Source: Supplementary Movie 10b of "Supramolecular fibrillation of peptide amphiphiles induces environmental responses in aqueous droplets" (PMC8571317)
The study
The authors enclose a synthetic peptide precursor (PC8) in water droplets in oil (dodecane with Span 80). Octanal added to the oil can react with it to give a peptide amphiphile designed to self-assemble into fibres. They examine how this affects the droplets. No cells are present.

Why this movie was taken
It tests an enzyme cascade split between two droplet populations. One holds glucose oxidase tagged with DyLight 405 (blue) plus non-fluorescent Amplex Red; the other holds untagged horseradish peroxidase plus glucose. Glucose oxidase makes H2O2 from glucose; peroxidase uses H2O2 to convert Amplex Red to resorufin (red). Thioflavin T (green) reports peptide fibres. Octanal is the trigger. Single-panel epifluorescence view, apparently overlaid on transmitted light; 10a and 10b show different areas. Playback is stated as 2 frames per second at 30x, implying about 15 s per frame. The stated 10 s length does not match this file's 16 frames. No clock or scale bar is visible.

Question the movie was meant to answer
Do the colours of the two droplet populations change over time, and if so, where, when and in which droplets?

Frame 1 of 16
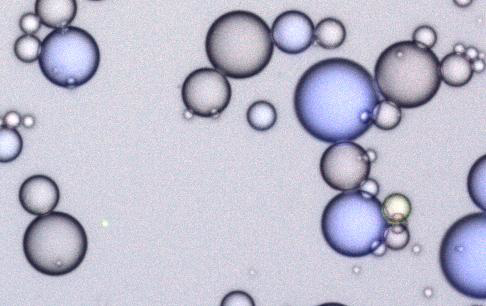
The system is a cell-free enzyme cascade split between two kinds of water droplet, each held apart by oil and a Span 80 layer. Droplets filled with DyLight-tagged glucose oxidase and Amplex Red are plainly labelled; most unlabelled ones should hold peroxidase and glucose. Neither can make resorufin alone: glucose must reach the oxidase, and the resulting H2O2 and Amplex Red must then meet peroxidase, by molecules crossing between droplets or by droplets merging. Octanal, arriving through the oil, should convert PC8 into an amphiphile that assembles into thioflavin T-binding fibres. The experiment asks whether this opens communication, and the droplet where resorufin first appears will hint at what has moved.

For now the compartments are largely separate. Oxidase stays inside its own droplets, even where they press against unlabelled neighbours, so contact has not mixed their proteins. Resorufin is absent or very low: a few unlabelled droplets beside oxidase-rich ones look slightly warmer than distant ones, which could be early product or merely background. Thioflavin T is not generally raised; one small droplet in a cluster and a speck in the oil stand out, possibly early fibres or aggregates. Whether octanal has already been added cannot be told from this frame.

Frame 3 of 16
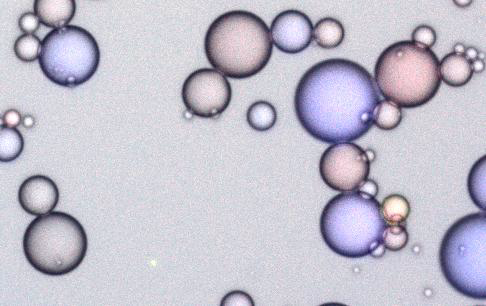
The split cascade is now running: resorufin is building up in unlabelled droplets that touch oxidase droplets or are linked to them through another droplet. It rises over both steps, about 30 s, most strongly in the large droplet next to the biggest oxidase droplet, and weakly in one reached only through an unlabelled neighbour. The pair far from any oxidase droplet barely changes, so the early warmth is better read as product than as background.

No droplets merge and DyLight-oxidase stays put, so small molecules are probably crossing: glucose to the oxidase, then H2O2 and Amplex Red to the peroxidase. The dependence on proximity suggests short-range passage across contacts, although Span 80 micelles could carry them over short distances. The two oxidase droplets in the central chain already gain resorufin too, about half as much as the leading peroxidase droplet, while their DyLight signal holds steady. Product therefore seems to return across the contacts almost as soon as it forms, unless some peroxidase has crossed the other way.

Thioflavin T has not risen generally; the one bright droplet now adds resorufin to it. Fibre-made channels therefore remain unproven.

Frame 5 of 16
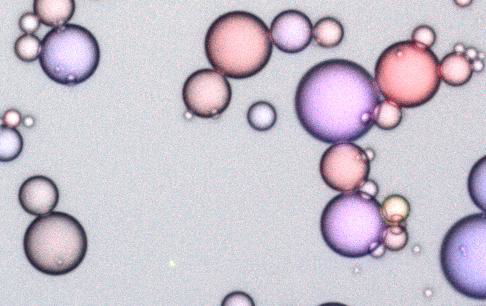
The cascade speeds up over these roughly 30 s, and resorufin accumulates on both sides of the droplet contacts. It climbs in the peroxidase droplet beside the largest oxidase droplet until its centre reaches the display limit, and strengthens in that droplet's smaller neighbours and in the three- and four-droplet chains. Connected oxidase droplets gain resorufin just as steadily. The product probably diffuses back, although untagged peroxidase crossing over and working there would look the same. DyLight-oxidase does not visibly enter its neighbours, and nothing fuses, so whatever links the droplets seems to favour small molecules.

The oxidase droplet touching no neighbour reddens only faintly, but it is small and so gives a short light path; for its size it gains about as much as the distant unlabelled pair, and as the oxidase droplet in the separate cluster. Both isolated sites lag the central chain, so proximity still matters, yet their rise above an unchanged oil background suggests slower transport through the oil as well as across contacts. Thioflavin T shows no general increase, so fibres at the contacts remain a guess.

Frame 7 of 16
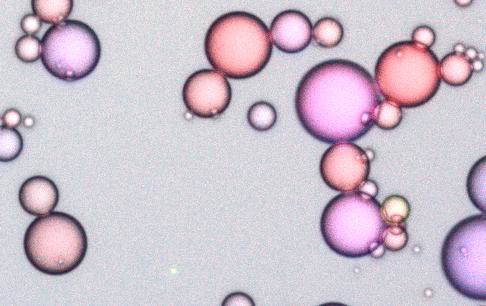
Resorufin keeps spreading through the droplet network, and the early peroxidase droplet is the first to level off. The centres of the reddest droplets have reached the display limit, so their rims, which have not, are the better guide. At the rim of the early peroxidase droplet resorufin rises more slowly with each step, so its substrate may be running low, or product may be leaking out as fast as it forms. The largest oxidase droplet still climbs at a steady pace, as expected if it keeps receiving product from its neighbours. The large peroxidase droplet in the four-droplet chain is catching up, and the oxidase droplet in the separate cluster follows later, so each cluster seems to run on its own delay.

The distant peroxidase pair clearly reddens while the oil does not. With no oxidase droplet in visible contact, it probably receives reagents or resorufin through the oil. In fluorinated-oil emulsions, surfactant assemblies do carry resorufin between droplets, but over hours (PMC4735829); here the rise takes under a minute, in a different oil with Span 80. The isolated oxidase droplet gains almost as much for its depth as the pair does. Contact is therefore not needed for resorufin to appear.

Nothing fuses, and thioflavin T does not visibly rise.

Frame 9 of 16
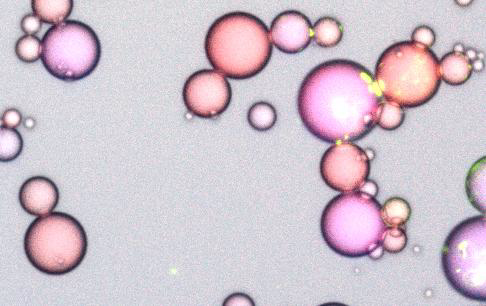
Peptide fibres now become visible, and abruptly. Thioflavin T first outlines the rim of an oxidase droplet at the field's edge; about 15 s later it marks contacts between the largest oxidase droplet and its peroxidase neighbours, plus a contact in the upper chain. Such a delay followed by a burst suggests nucleated assembly, probably where octanal from the oil meets PC8 at the droplet surface. Specks and haze over some droplets may be fibres inside or on out-of-focus surfaces.

Fibres at contacts could provide bridges or channels, but resorufin was already spreading before they became detectable. Early transport therefore used either fibres too sparse to see or another route. The distant pair keeps reddening without visible fibres, supporting passage through oil. Oxidase droplets at the edge and in the separate cluster also gain resorufin, while the brightest early peroxidase droplet gains mainly thioflavin T signal. No droplets merge, and DyLight-oxidase does not visibly cross the fibre-marked contacts.

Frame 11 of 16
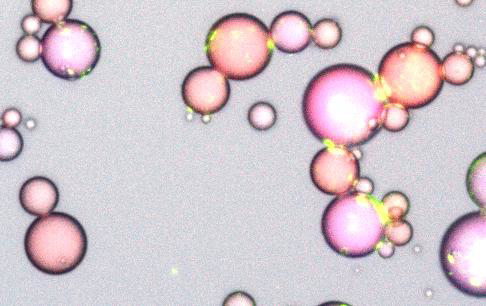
Fibre assembly spreads through the connected droplets, each apparently nucleating at its own moment. Within about 15 s, a thick thioflavin T-positive band appears where the lower oxidase droplet meets two small peroxidase droplets, and patches form on the large peroxidase droplet in the upper chain. The area of dense fibre roughly triples in that step and hardly grows in the next, though the oxidase droplet in the separate cluster gains its rim patches about 15 s later. The isolated oxidase droplet also brightens faintly with thioflavin T, and patches form on free surfaces as well as contacts, so nucleation seems to need octanal and an interface rather than a neighbour; contacts may also collect or trap fibres.

The central cluster shifts as its fibres form: the peroxidase droplet between the two large oxidase droplets slides sideways, yet the chain stays together. Amphiphile formation probably alters interfacial tension and drives local flow, perhaps with fibres helping adhesion. The fibre-free distant pair stays still, as this predicts, but the separate cluster had already drifted before its fibres appeared, so oil flow must contribute too.

Resorufin rises modestly, clearest toward the largest oxidase droplet's rim, where the gain shrinks again over the second step. A fibre-driven burst of transfer is therefore not evident, although some thioflavin T light spills into the resorufin signal and droplet centres are at the display limit. No droplets fuse.

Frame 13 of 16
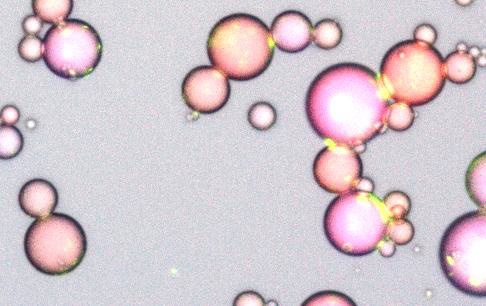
Fibre assembly now reaches the distant peroxidase pair: within about 15 s thioflavin T marks the lower rim of its larger droplet and faintly the contact between the two, and it persists. With no oxidase droplet in visible contact, this strengthens the view that octanal delivered through oil is enough, each droplet nucleating after its own delay. The pair also shifts slightly, as expected if amphiphile alters its surface tension, though flow in the oil could do the same.

Elsewhere fibres redistribute more than they multiply. The thick bands at oxidase–peroxidase contacts hold their place as the cluster drifts, so they are probably anchored there. On the upper chain's large peroxidase droplet, rim patches become a diffuse haze, probably as fibres slide over the curved surface, out of focus.

Resorufin still creeps up in the connected oxidase droplets, most clearly near the rim, while the peroxidase droplets change little. No larger droplets fuse, and DyLight-oxidase does not visibly cross, so the fibre bands have not opened a route for bulk mixing.

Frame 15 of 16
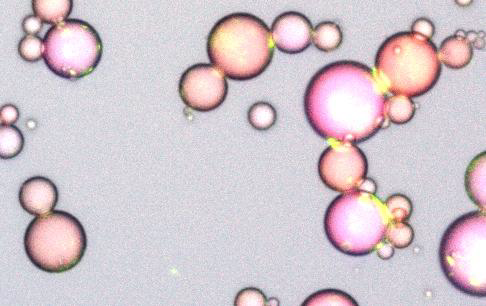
The cascade appears to have reached a plateau while the fibre-bearing droplets keep rearranging. The centres of nearly all the larger droplets are at the display limit and could hide a further rise, but resorufin no longer increases at the rims of the connected oxidase droplets, which are below it. Substrate may be running out, or production may be balanced by exchange.

The large peroxidase droplet pivots about 6° around its oxidase neighbour without leaving the fibre-marked contact, carrying its satellites along. The peroxidase droplet between the two large oxidase droplets slides sideways but also stays joined to both. The thioflavin T bands follow these contacts, so fibres probably act as flexible adhesions, while uneven amphiphile at the surfaces, or oil flow, drives the motion. One satellite's contact looks slightly drawn out yet holds without a thick fibre band, so ordinary droplet adhesion may contribute.

The distant pair shifts together and keeps its fibre-marked rim. No new fibre burst, fusion of large droplets or visible transfer of DyLight-oxidase occurs.

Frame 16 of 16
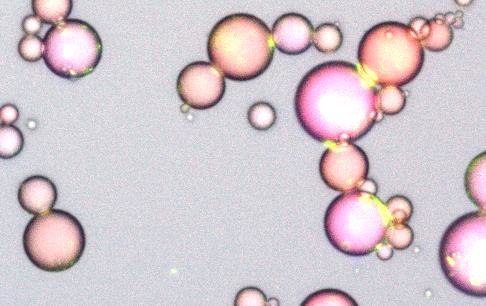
Fibre-linked droplets keep rearranging while the cascade stays on its plateau. The large peroxidase droplet swings about 10° further around the largest oxidase droplet, faster than before, and the oxidase droplet itself shifts over the peroxidase droplet below; the thioflavin T bands persist at both contacts. Two satellites move in opposite directions around the large peroxidase droplet until they meet, and the previously drawn-out contact closes up. This is not rigid rotation: droplets slide over fluid surfaces, probably driven by uneven amphiphile, oil flow or adhesion between the satellites. They touch without visibly fusing.

Resorufin does not rise at the rim of the largest oxidase droplet; a burst in the newly touching satellites could not be seen, since they are already at the display limit. Overall, peroxidase droplets near oxidase redden first, connected oxidase droplets follow within about 15 s, and more distant droplets, isolated or paired, gain signal later. Visible fibres arrive after most of this rise. In the paper's control movie without octanal neither resorufin nor thioflavin T rises, so octanal probably opens the exchange, but this movie cannot show how: fibres too sparse to see, amphiphile not yet in fibres, or easier passage through the oil remain possible. The fibres do accompany lasting adhesion, and DyLight-oxidase stays compartmentalised throughout.

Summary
Two droplet populations, kept apart by oil and Span 80, each hold half of a cascade. Resorufin needs glucose to reach the oxidase, and H2O2 and Amplex Red to meet peroxidase. At about 15 s per frame, resorufin is minimal at the start. By 30 s it accumulates in peroxidase droplets joined to oxidase droplets and, about half as strongly, in the central oxidase droplets, probably by back-diffusion. A peroxidase pair with no visible oxidase contact follows more slowly and is clearly red by 90–120 s; an isolated oxidase droplet keeps similar pace for its size. Thioflavin T-positive fibres appear from about 105–120 s, first on an edge oxidase droplet's rim and then at contacts. Dense fibre roughly triples between 120 and 135 s and then stays nearly constant, reaching the distant pair at about 165 s. Droplet centres reach the display limit early, but their rims show resorufin levelling off at about 90–105 s in the leading peroxidase droplet and 165–180 s in the connected oxidase droplets. Fibre-marked contacts persist to 225 s while droplets slide and pivot. No large droplets visibly fuse, and no DyLight-oxidase transfer is apparent, so small molecules probably carry the exchange.

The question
Yes, both populations change. Peroxidase droplets near oxidase redden first (frames 2–5), most strongly beside the largest oxidase droplet. Connected oxidase droplets shift from blue through violet to pink (from frame 3 to about frame 12), while the distant peroxidase pair reddens mainly in frames 4–9. The isolated oxidase droplet changes over a similar period and looks weak mainly because it is small. Green fibres appear at rims and contacts from frames 8–9, and on the distant pair at frame 12.

The movie answers where and when clearly, but the mechanism only partly. The paper's control movie without octanal shows no rise in resorufin or thioflavin T, even in touching droplets, so the exchange appears to need octanal. Yet some 60–80% of the resorufin rise at the droplet rims measured precedes visible fibres, so transfer through visible fibres cannot explain most of it; fibres too sparse to see, or amphiphile not yet in fibres, could. Clipped centres limit comparison of amounts.

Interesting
1. The distant peroxidase pair gains resorufin without visible oxidase contact or fibres, and a lone peroxidase droplet in movie 10a does the same. Reagents or product may travel through oil, perhaps in Span 80 micelles; in fluorinated oils surfactant assemblies carry resorufin, though over hours (PMC4735829). I am confident of the rise, but unsure of the route, since contacts may lie out of view. Test: load resorufin alone into some droplets, and vary spacing, Span 80 and octanal.

2. One small droplet is thioflavin T-positive from frame 1, but loses most of that signal between frames 10 and 13, after a thick fibre band forms at the neighbouring oxidase contact. Its fibres may have moved there or seeded assembly; bleaching or masking by resorufin is also possible. Confidence is low. Test: use confocal imaging and add labelled, preformed fibre seeds.

3. Droplets pivot and slide without losing fibre-marked contacts (frames 11–16), the large peroxidase droplet swinging about 17° around its oxidase neighbour. Fibres may form flexible adhesions while uneven amphiphile drives surface flow. The motion is clear, but the cause is uncertain, because the separate cluster drifted before its fibres appeared, so oil flow contributes. Test: track beads in the oil, and pull droplet pairs apart with and without octanal.

